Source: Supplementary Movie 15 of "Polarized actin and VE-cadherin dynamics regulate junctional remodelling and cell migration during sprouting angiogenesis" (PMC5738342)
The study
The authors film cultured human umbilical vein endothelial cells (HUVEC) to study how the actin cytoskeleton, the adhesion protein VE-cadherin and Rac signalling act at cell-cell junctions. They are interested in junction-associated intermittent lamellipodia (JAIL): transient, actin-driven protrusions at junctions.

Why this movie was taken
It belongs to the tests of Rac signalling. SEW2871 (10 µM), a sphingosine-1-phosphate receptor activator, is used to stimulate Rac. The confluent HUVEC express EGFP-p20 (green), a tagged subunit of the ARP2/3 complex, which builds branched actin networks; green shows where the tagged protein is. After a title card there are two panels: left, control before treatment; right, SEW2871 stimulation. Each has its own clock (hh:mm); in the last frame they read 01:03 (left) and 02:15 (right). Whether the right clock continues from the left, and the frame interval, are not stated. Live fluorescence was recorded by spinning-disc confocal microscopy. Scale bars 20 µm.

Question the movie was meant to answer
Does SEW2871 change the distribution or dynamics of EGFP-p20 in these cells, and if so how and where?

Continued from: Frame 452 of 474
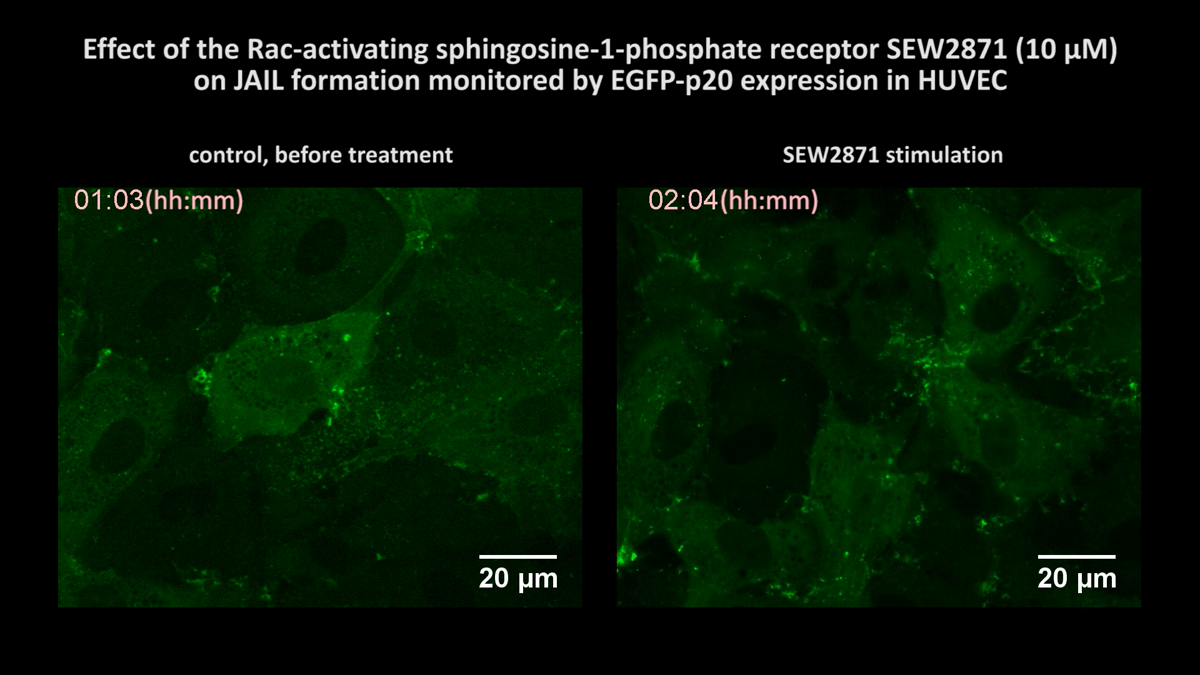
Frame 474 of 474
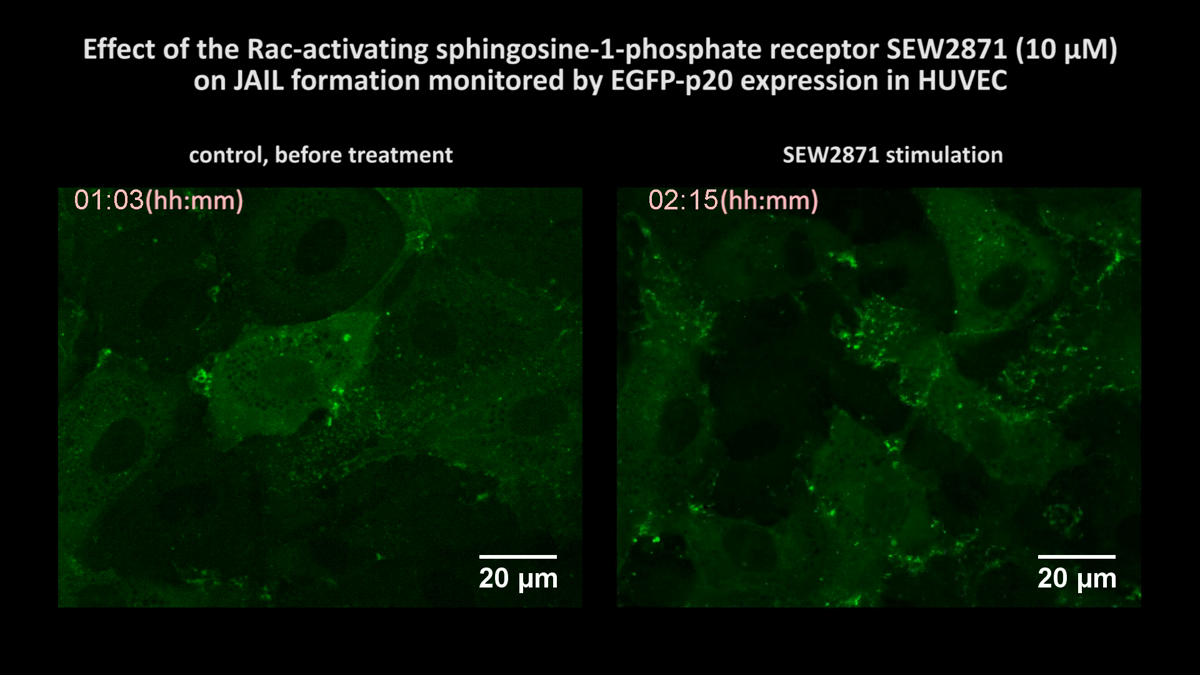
The cell below the right neighbour has turned the long-lived ARP2/3 focus into an advancing protrusion. Its EGFP-p20 fan moves about 10 µm over darker territory between 02:04 and 02:15, with a bright front by 02:13 and dim cytoplasm filling behind it, while the right neighbour keeps a smooth, nearly patch-free edge alongside. I read this focus as repair of a shrinking shared contact; it now looks more like one cell's leading lamellipodium, probably using branched actin to migrate over or under neighbours.

Brief bursts continue elsewhere: the left neighbour's corner flares at 02:11, the right neighbour's upper margin at 02:13, and patches appear near the sisters' border at 02:06 and 02:15.

Overall, SEW2871 was followed by a rapid, widespread rise in EGFP-p20 recruitment, then more and broader local sites for two hours. This supports increased JAIL formation, probably through Rac, but migration and division contribute, and there is no vehicle control, VE-cadherin marker or Rac readout.

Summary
Endothelial cells keep a sheet closed while remodelling their contacts. In the accepted model, sparse VE-cadherin lets ARP2/3 build a small overlapping lamellipodium, where new contacts form. Control cells already did something similar: over 63 min EGFP-p20 patches appeared at scattered margins, often moving within about 5 min, and grew fewer with time. The stimulated panel almost certainly shows the same field minutes later. By 00:02 in SEW2871, EGFP-p20 lined most of the central cell's margin and patches rose in its neighbours; by 00:05–00:15 this surge had become local, staggered bursts, which continued to 02:15. Rac probably made protrusion more permissive while local contact weakness chose the site, but neither was measured. The sheet also changed shape: the tether above the central cell was lost by about 00:40, a dark space opened beside the upper neighbour to about 250 µm² and was covered by right-hand neighbours at 01:15–01:21, the upper neighbour divided at about 01:38, and its daughters respread by 01:48. After 02:04 the cell below the right neighbour advanced a broad EGFP-p20-rich protrusion.

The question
The movie answers largely yes for distribution. Bright EGFP-p20 patches rose from about 115 to 570 µm² over the field within 2 min (frames 204 to 208), against at most about 250 µm² in any control minute (frames 76 to 203). From 00:06 on they averaged about 260 µm² in about 80 patches, against 130 µm² in about 48 patches over the control. The control itself fell from about 185 to 90 µm², so the gain is nearly threefold over its end but only about 1.4-fold over its start; judged relative to local brightness, which allows for dimming, almost every stimulated minute exceeds every control minute. Turnover barely changed: about 59% of patch area was still in place after 1 min and 41% after 3 min in both panels. SEW2871 was thus followed by more and slightly larger sites, at shifting margins, with no longer life. It is one field without vehicle control. Increased JAIL formation is supported; without VE-cadherin or Rac readouts, junctional overlap and Rac dependence are unproven.

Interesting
First, ARP2/3 use changed with division. The dividing cell was nearly patch-free until 01:36; its daughters then gained bright margins, and a line between them lasted from about 01:44 until it faded by 02:01. ARP2/3 may build the sister junction more than maintain it. Division is clear; the role is moderately likely. Imaging VE-cadherin while inhibiting ARP2/3 after cytokinesis would test it.

Second, the sheet-wide surge lasted only minutes, yet local bursts persisted. In other HUVEC, S1P raised Rac1-GTP for only about a minute and protrusion for about 5 min (PMC4320108), so a brief receptor response is a good candidate for the surge; residual Rac activity could sustain the rest, and fluid addition is not excluded. I am confident of the two phases and unsure of the cause. A Rac biosensor, vehicle, S1P1 antagonist and repeat dosing would separate these.

Third, the dark space beside the upper neighbour began to widen more than 40 min before its nucleus disappeared, and neighbours closed it with EGFP-p20-lined edges just as mitosis began. The cell may loosen its contacts well before dividing, and ARP2/3 in its neighbours may keep the sheet closed. Confidence is moderate for the sequence and low for the cause, from one event; a membrane marker and VE-cadherin would show whether a true gap opened.

